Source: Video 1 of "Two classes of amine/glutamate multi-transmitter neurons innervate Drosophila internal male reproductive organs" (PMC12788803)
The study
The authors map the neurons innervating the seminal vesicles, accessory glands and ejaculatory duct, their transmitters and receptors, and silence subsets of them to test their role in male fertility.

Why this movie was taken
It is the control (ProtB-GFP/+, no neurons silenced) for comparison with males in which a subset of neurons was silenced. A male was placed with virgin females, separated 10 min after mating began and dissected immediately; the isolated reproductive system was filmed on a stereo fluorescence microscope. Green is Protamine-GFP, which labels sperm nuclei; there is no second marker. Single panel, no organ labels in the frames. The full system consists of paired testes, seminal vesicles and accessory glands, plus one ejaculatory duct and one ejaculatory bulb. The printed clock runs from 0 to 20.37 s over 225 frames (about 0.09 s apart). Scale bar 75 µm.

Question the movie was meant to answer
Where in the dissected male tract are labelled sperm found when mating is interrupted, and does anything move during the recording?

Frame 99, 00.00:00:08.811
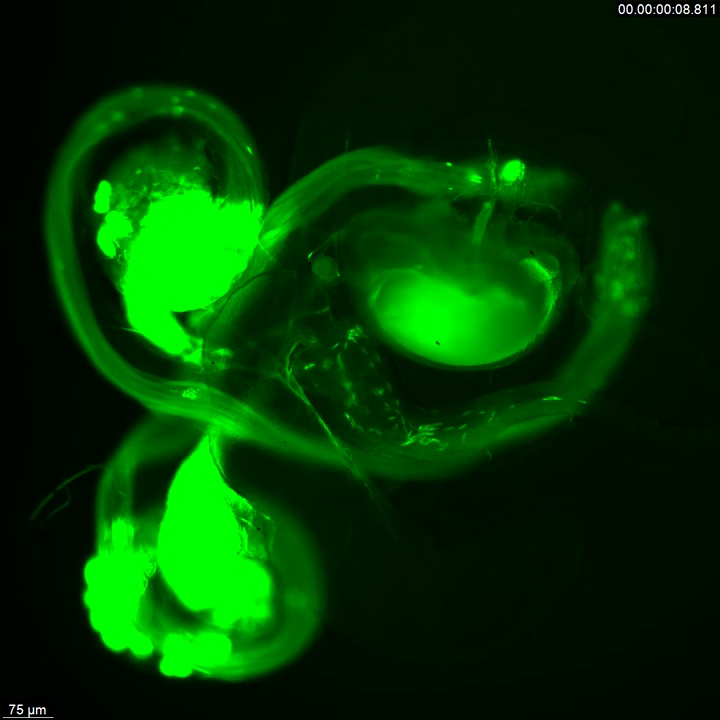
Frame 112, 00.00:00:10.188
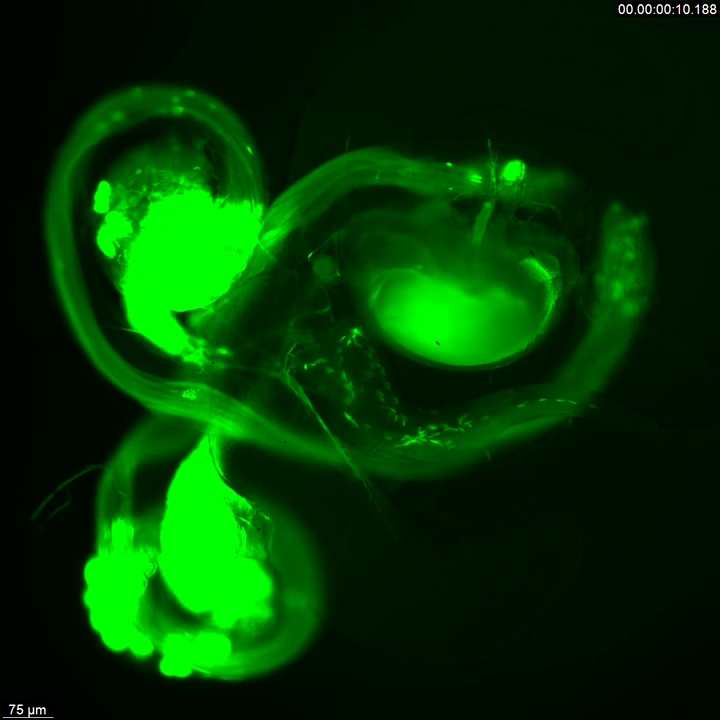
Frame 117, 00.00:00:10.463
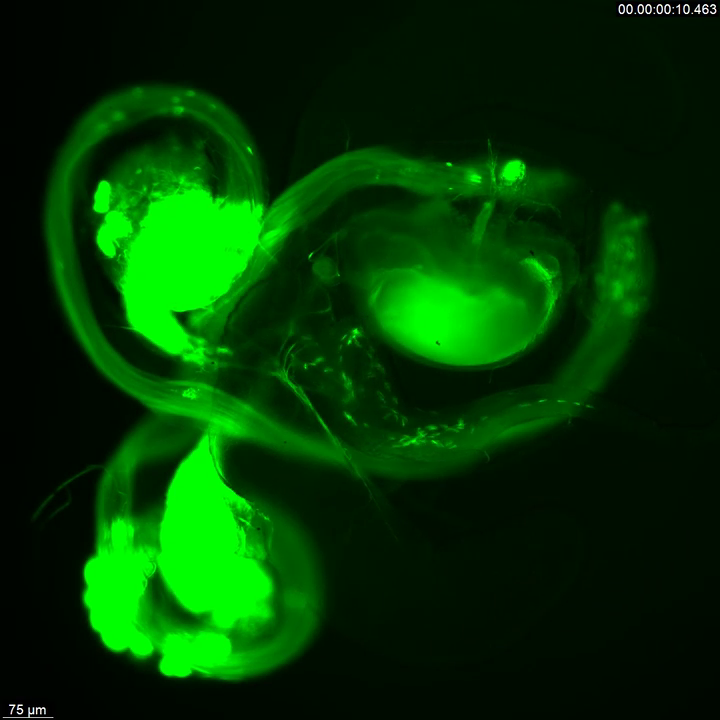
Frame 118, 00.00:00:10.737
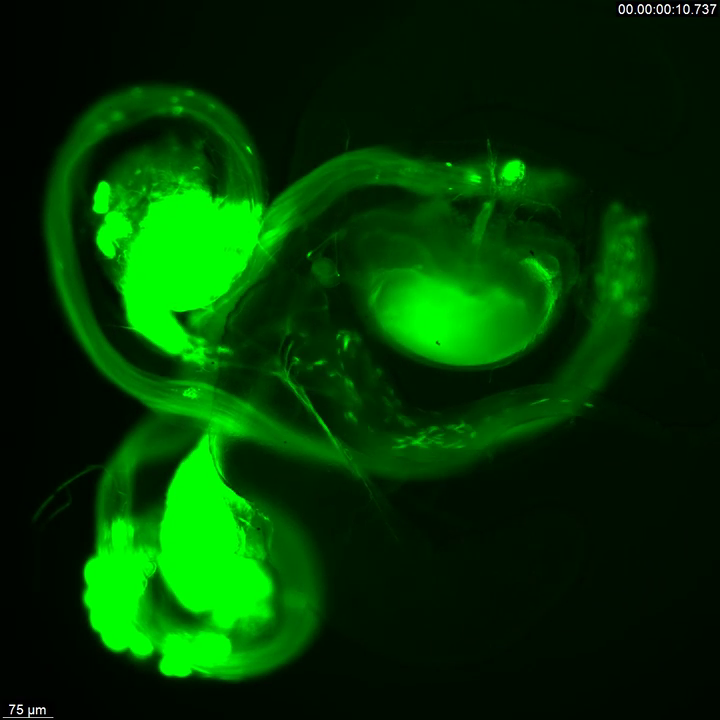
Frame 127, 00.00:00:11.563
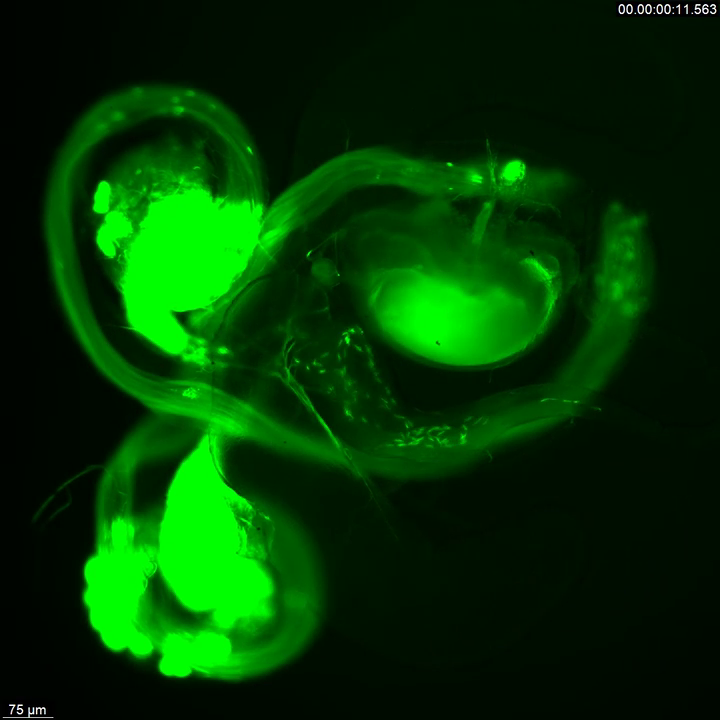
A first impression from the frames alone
A single brief twitch starts at the vesicle-duct junction, reaches the upper duct a fraction of a second later, then relaxes in the isolated tract. Frames: at 10.188-10.463 s the border beside the upper vesicle blurs, then gains an edge and a dark gap. At 10.737-11.013 s the Protamine-GFP nuclei in the upper duct turn into soft, elongated streaks, and by 11.563 s they are sharp again. The vesicle masses and bulb barely move, so stage drift or a global refocus is unlikely. Knowledge: duct and gland bases are muscular, and spontaneous peristalsis starting at this junction is described in the same study. Inference: muscle of the excised tract can still fire a coordinated, possibly propagating contraction, driven either by the muscle itself or by transmitter from cut axon terminals. It is the only abrupt tissue event in 20 s and expels no visible sperm, so contraction and emptying are uncoupled here.

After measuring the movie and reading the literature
Dissected male tract twitches once, moving sperm slightly
About ten seconds into the film the cut-out male fly tract gives one real twitch near the base of the sperm stores that jolts sperm in the duct; it fits spontaneous contractions already described for this organ, but its cause and exact starting organ cannot be told.

This is one event in one animal, and nothing in the film marks muscle, so cause and drive are untested. The twitch itself is real. Each image is stored three times, so it must be read at 0.275 s resolution. After about seven quiet seconds, dim tissue along the upper seminal vesicle and a bright fibre at the vesicle-duct junction move strongly between 9.9 and 10.2 s. The fibre shifts 2.0 and then 3.5 px, about 5 um; the duct apex stays within 0.8 px until 10.46 s and is displaced at 10.74 s; sperm in the bend are carried about 12 um by 11.0 s, and distal sperm move away from the junction and are largely back within a second. Bulb, right testis and left vesicle stay within 0.5 px, and only the duct bend loses sharpness. That excludes a bumped stage, refocus or bad frames.

Several measurements go against the first reading. In the first step the bend and distal duct already change 3.2 and 3.7 times more than usual, and duct sperm shift 1-2.6 px. Thus only the large duct displacement is delayed; a travelling wave is suggested, not shown. The film also opens with global settling that includes bulb and testes. Recovery is incomplete. And contents do move, so "contraction and emptying uncoupled" is not supported.

The likeliest cause is spontaneous contraction of muscle around the junction (about 0.75), split nearly evenly between a sphincter-initiated duct wave and an accessory gland or its base dragging the duct, because the first-moving sac-like tissue is unlabelled. A mechanical slip remains possible (0.18). Muscle-intrinsic drive and cut-axon drive cannot be separated.

The biology is not new. The paper says nerve-independent waves occur in this duct, citing Norville et al. 2010, and places their start at the vesicle sphincter by muscle calcium imaging; it also reports strong accessory-gland contractions. Videos 3-5 show recurrent activity, although my kymographs do not establish direction. Similar Rhodnius organs contract about five to six times a minute, and vesicle contractions moving sperm en masse were noted in another Protamine-GFP study. Video 1 and its figure are used only to show sperm in the duct.

The silenced male of Video 2 shows no comparable twitch in 54 s; apparent bursts are compression refreshes. One dim specimen says nothing about silencing. Verdict: a real, ordinary movement of a known kind.

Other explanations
1) Accessory gland or base contracts and drags the duct (0.35, inside the 0.75). For: first strong motion is in a dim sac-like tissue along the upper vesicle; the paper reports occasional strong coordinated gland contractions, Video 9. Against: identity unlabelled; Video 9 not opened.
2) Mechanical release, snag or settling (0.18). For: global settling at the start, lasting offset of the fibre, near-simultaneous small change along the duct. Against: quiet for about 7 s, to-and-fro sperm displacement.
3) Stage bump, drift or refocus (<0.03). Against: bulb and testes <=0.5 px, sharpness kept.
4) Compression or repeated-frame artefact (<0.03). Frames are triplicated and codec refresh fakes bursts in Video 2, but bright landmarks here move several pixels coherently.
5) Sperm motility alone (<0.03). Nuclei rearrange throughout, but sperm-free fibres and tissue edges move too.

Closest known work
Nearest: PMC12788803 (source; passages read): same organ and species, spontaneous waves initiated at the vesicle/duct sphincter; differs in muscle GCaMP rather than sperm label in a just-mated male. PMC10146185 (passages read): Rhodnius seminal vesicle, transparent accessory gland and ejaculatory duct are myogenic in vitro, 5.8, 4.9 and 5.7 contractions per minute; different insect. PMC10786823 (passages read): Drosophila Protamine-GFP sperm in dissected male tracts; mass movements from contraction of the whole seminal vesicle, sperm moving swiftly in the ejaculatory duct; no junction-to-duct sequence in the passages read. Norville et al. 2010: only as cited in the source. PMC12324174: preprint of the source, not opened. Left as new: at most one example, seen through sperm, of sperm displaced outward and partly back by one twitch.

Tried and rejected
Global drift or refocus (rejected). Codec or duplicate-frame artefact (rejected for the main movie). Bursts in Video 2 as repeats of the twitch (rejected as codec refresh). Start-of-movie motion as an earlier twitch: it includes bulb and testes, so more like settling. Wave speed from kymographs: too few images, none quoted. Duct-wall tracking after 10.7 s: templates lost, not used. Direction of waves in Videos 3-5: not established by my kymographs. Video 9 was not opened, so the accessory-gland rival rests on the text.

